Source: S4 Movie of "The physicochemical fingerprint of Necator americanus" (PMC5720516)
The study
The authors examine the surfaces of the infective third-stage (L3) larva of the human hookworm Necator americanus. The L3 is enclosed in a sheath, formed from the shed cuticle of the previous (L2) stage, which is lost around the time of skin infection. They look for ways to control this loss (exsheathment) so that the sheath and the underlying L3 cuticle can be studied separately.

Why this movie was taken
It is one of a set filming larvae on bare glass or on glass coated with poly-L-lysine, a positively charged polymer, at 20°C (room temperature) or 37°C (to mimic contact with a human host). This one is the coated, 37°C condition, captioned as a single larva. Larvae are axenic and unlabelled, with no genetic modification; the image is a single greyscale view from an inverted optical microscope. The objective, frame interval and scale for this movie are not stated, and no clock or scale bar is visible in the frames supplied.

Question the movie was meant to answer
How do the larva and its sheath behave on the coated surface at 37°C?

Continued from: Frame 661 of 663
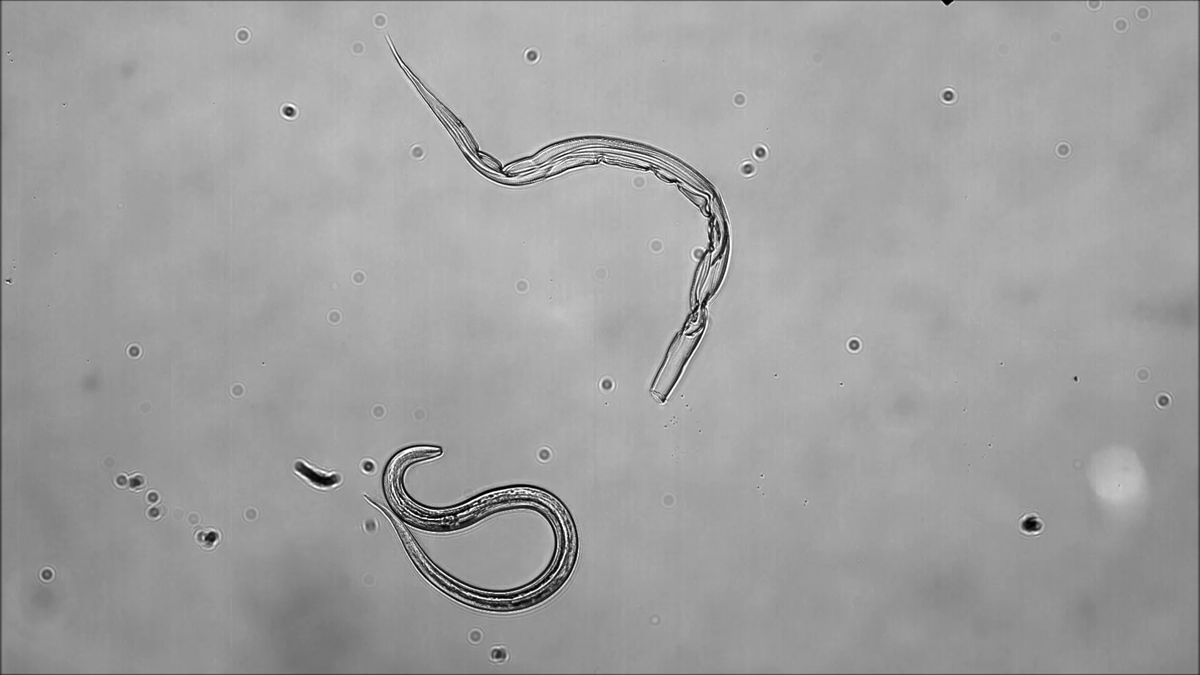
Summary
The hookworm L3 lives inside a loose, dead L2 cuticle. Its longitudinal muscles bend a pressurised body that can slide within this sleeve. At frames 1–47 the larva undulated with both sheath ends held and drew its head back from the sheath tip. The tail broke free between frames 71 and 73. By frame 91 the head had slid forward again; it then filled the tip, which came off its anchorage between frames 109 and 127. After a stall, the head appeared to breach the sheath at frames 187–193, with a paired step by frame 197. From then on, bends passing tailward probably drove the body out through a visible ring-like rim: about a third of the body was out at frame 281, half at 337, two-thirds at 385 and three-quarters at 395. The tail sheath stayed nearly fixed and its vacated stretch collapsed. The L3 was fully out by frame 413, and the sheath sprang into an open-ended tube. The larva broke contact by frame 563, swam and coiled to frame 647, and at frame 661 moved mainly its ends. The empty sheath then stayed put.

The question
Largely answered for this larva. On the coated surface at 37°C, it clearly exsheathed head first and left its sheath behind as a nearly whole, open-ended tube (frames 187–413). The L3 then moved freely while the sheath stayed stationary (frames 563–661), so the two surfaces became physically separate. Sheath attachment was local and changed: the tail released by frame 73 and the head tip by frame 127, and the tail sheath later acted as the anchor. This fits adhesion to poly-L-lysine, but drag could contribute. The companion movies support a joint effect. In the sampled frames, larvae on bare glass moved without visible cast sheaths at 20°C or 37°C, and on coated glass at 20°C most lay nearly still, also without visible casts; on coated glass at 37°C many stationary casts lay among moving larvae. That suggests warmth supplies the activity and the coating supplies the hold. With one movie for most conditions and unknown prior incubation, this remains suggestive; counts from replicate slides are needed.

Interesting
1. At frames 25–91 the sheath tip looks rounded and closed, with a small ring that is probably its moulded mouth lining; from frame 413 it is a square-cut open rim, and no cap is visible. The opening therefore probably formed between about frames 103 and 187, around when the head filled the tip. This could mean a preformed or enzymatically weakened ring. I am confident of the two end states, but not of the cause. Electron microscopy of sheathed tips and protease inhibitors would test this.

2. The larva retreated inside the sheath, re-entered the tip and stalled before emerging (frames 31–187). This may be a loosening or ramming routine, or ordinary undulation. The sliding is clear; its function is a guess. Tracking head position and breach time in many larvae, with partial muscle paralysis, would help.

3. The sheath buckles into ridges and stays put, whereas the L3 bends tightly without coarse ridges and swims away (frames 91, 647, 661). The L3 cuticle may be less adhesive and better supported by internal pressure. I am moderately sure of the contrast, but thrashing confounds adhesion. Pull-off forces and stiffness of sheaths and immobilised L3s could be measured by atomic force microscopy on coated and bare glass.

